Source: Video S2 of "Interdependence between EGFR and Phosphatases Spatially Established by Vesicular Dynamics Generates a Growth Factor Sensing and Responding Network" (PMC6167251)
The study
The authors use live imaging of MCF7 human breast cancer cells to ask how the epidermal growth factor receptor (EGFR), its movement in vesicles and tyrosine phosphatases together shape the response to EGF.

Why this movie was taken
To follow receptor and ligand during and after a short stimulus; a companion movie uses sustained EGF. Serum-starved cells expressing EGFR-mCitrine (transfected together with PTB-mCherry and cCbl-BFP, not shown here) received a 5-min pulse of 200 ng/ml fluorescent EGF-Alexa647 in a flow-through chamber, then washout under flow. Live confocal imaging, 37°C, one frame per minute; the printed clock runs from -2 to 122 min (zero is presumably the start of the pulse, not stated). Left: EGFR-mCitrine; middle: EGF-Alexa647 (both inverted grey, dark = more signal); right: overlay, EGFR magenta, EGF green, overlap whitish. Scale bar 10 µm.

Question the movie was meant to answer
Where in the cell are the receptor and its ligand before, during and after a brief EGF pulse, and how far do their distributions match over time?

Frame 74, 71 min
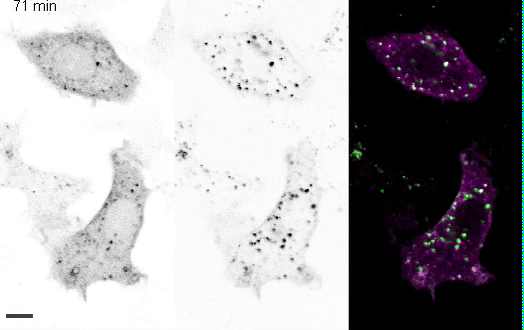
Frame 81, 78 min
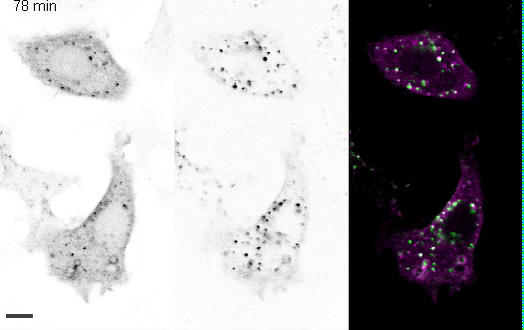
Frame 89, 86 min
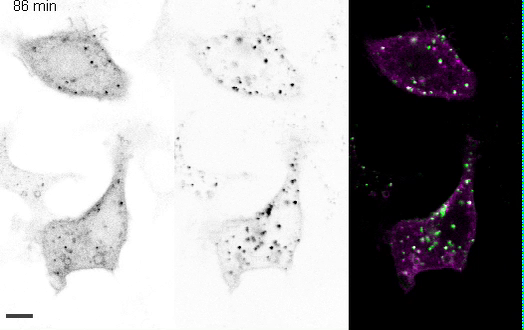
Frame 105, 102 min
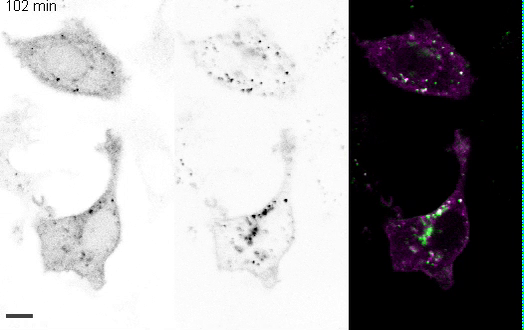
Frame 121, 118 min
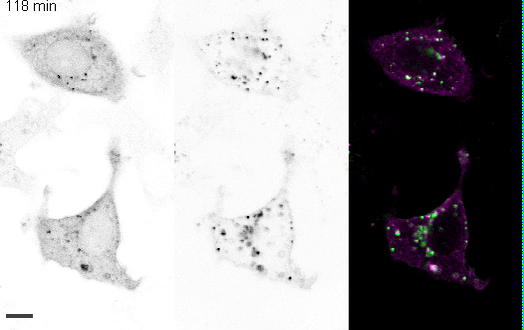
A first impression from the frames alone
Ruffle-derived, EGF-poor EGFR rings meet old EGF endosomes, and one becomes among the strongest dual-signal bodies in the cell. Seen: hollow EGFR rings appear beneath basal ruffles from about 66 min with a low EGF:EGFR ratio like that of the cell edge. A later ring (104 min) gains an EGF spot at its rim by 107, EGF puncta form a chain toward it by 111-114, and by 118 it is a body rich in both signals. Lumens are visible again by 120, so docking or partial fusion is as likely as full merger. Established: macropinosomes can receive membrane from other endosomes. Inference: largely unliganded surface receptor could enter by macropinocytosis and share a compartment with ligand-activated receptor more than 100 min after the pulse. This would be a way, not covered by the background, for the two pools to mix again after separating.

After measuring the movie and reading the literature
Receptor-coated bubbles cluster with old growth-factor vesicles
In one cell, long after a brief dose of growth factor, receptor-rimmed bubbles beneath ruffling edges were joined by vesicles holding both growth factor and receptor, but the movie cannot show whether they merged.

What cannot be tested comes first. The movie has no fluid marker, depth series or occupancy probe, so macropinocytosis, membrane fusion and "unliganded" receptor remain inferences.

What is seen is narrow. Hollow EGFR rings of about 3 um appear beneath ruffles of one cell of two. Four could be followed by eye, the first from about 50 min at the other end of the cell. One of the four became part of the strongest dual-signal body in that cell, by 118 min. Another collected EGF bodies but stayed hollow for about 20 min, one became compact and dimly dual, and one stayed EGF-low. An automatic ring count was too insensitive to help.

The rings fit membrane taken from the cell edge. Measured against the same exterior background, ring EGF/EGFR is 0.48-0.55 and ruffles read 0.40-0.51; local subtraction gives higher ring values. The ring therefore carries EGF of its own: ligand-low, not ligand-free. The EGF panel was blank before stimulation.

The brightening story changes. The EGF spot at the rim at 106-107 min appears outside it, undimmed, at 108. The step comes at 113 min, when an object carrying both EGFR and EGF arrives. A minute earlier its presumed position held less EGFR, so its tracking is uncertain. At 113-116 min the joint signal is 0.98-1.43 times the sum for EGFR and 0.84-1.44 for EGF; by 118-122 min it is 1.36-1.85 and 1.10-1.70. That late gain speaks against mere juxtaposition of two objects; more vesicles, focus or fusion could supply it. Several lumens remain visible.

The association is more than momentary overlap: correlation falls from 0.76 to 0.05-0.44 with lagged frames, and 1.7% of random tracks match its mean, although 8.3% match its minimum. A 2.5 um section still allows overlap in depth. The companion movie shows a ring but no contact.

The best reading is a macropinosome clustered with an older endosome, with partial fusion a live rival. In the paper's figures opened, radial averages hide such events, and its scheme lacks this route. Macropinosomes gaining older compartments' content is known, while fusion with early endosomes is reported to be rare in EGF-stimulated A431 cells. What is left as new is one event in one MCF7 cell.

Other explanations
(a) Partial or full fusion with an old EGF endosome (0.3). For: body stays together ten frames, late signal exceeds the sum, the 93-100 ring also became compact and dual. Against: visible lumens, near-addition at contact, first spot apparently left unchanged. 
(b) Overlap within the 2.5 um section, channels scanned sequentially (0.15). For: dense puncta; 8.3% of tracked starts match its minimum correlation. Against: only 1.7% match its mean; correlation is lost with time lag. Likely for the 106-107 min spot. 
(c) Rings are endosomes swollen by overexpression (0.2). For: EGFR and cCbl are overexpressed; PMC7194439 reports enlarged endosomes in EGFR overexpressers; rings in 1 of 2 cells. Against: under ruffles, ruffle-like ratio. 
(d) Bleed-through or display scaling (under 0.03): EGF panel blank before stimulus. 
(a)-(b) concern the contact and (c) the ring identity, so they are not exclusive.

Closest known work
Nearest opened: PMC2576169 (SNX5, passages): EGF raises macropinocytosis at EGFR-bearing membrane; macropinosomes gain dextran from preloaded late endosomes/lysosomes. Same: macropinosomes meet older compartments. Differs: fluid cargo, HEK cells or macrophages, no EGFR/EGF contents. Left as new: only the sight of EGFR-rimmed rings joined by a dual-positive body at 113 min in 1 MCF7 cell. 
PMC514490 (passages): cites Hewlett 1994 (not opened) that in EGF-stimulated A431 cells macropinosomes seldom fuse with early endosomes; counts against fusion. 
PMC2966440 (passages): macropinosomes recycle in A431; late endosome/lysosome fusion 20-25 min after formation. 
PMC7194439 (passages): EGF/EGFR vesicles fuse with EEA1 vesicles; not macropinosomes. 
PMC4716840 (same group, passages): both EGFR pools already pass through Rab5 endosomes. 
PMC5018483 (review, passages): EGFR as a macropinocytosis marker.

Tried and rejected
Bleed-through, misregistration, repeated frames and wide saturation (at most 2 EGFR px) rejected. Feeding by the 106-107 min spot rejected. EGF poured from an EGFR-poor body rejected: the arrival carried EGFR, though one minute earlier the object at its assumed earlier position measured EGFR 1100 and EGF 3103, so its EGFR content or identity is uncertain. Pure addition rejected for 118-122 min. Automatic ring count rejected as insensitive. Edge-minus-cytosol ratio failed. Early-ring track drifted and its trend was not used. Box mass balance contaminated by other puncta.

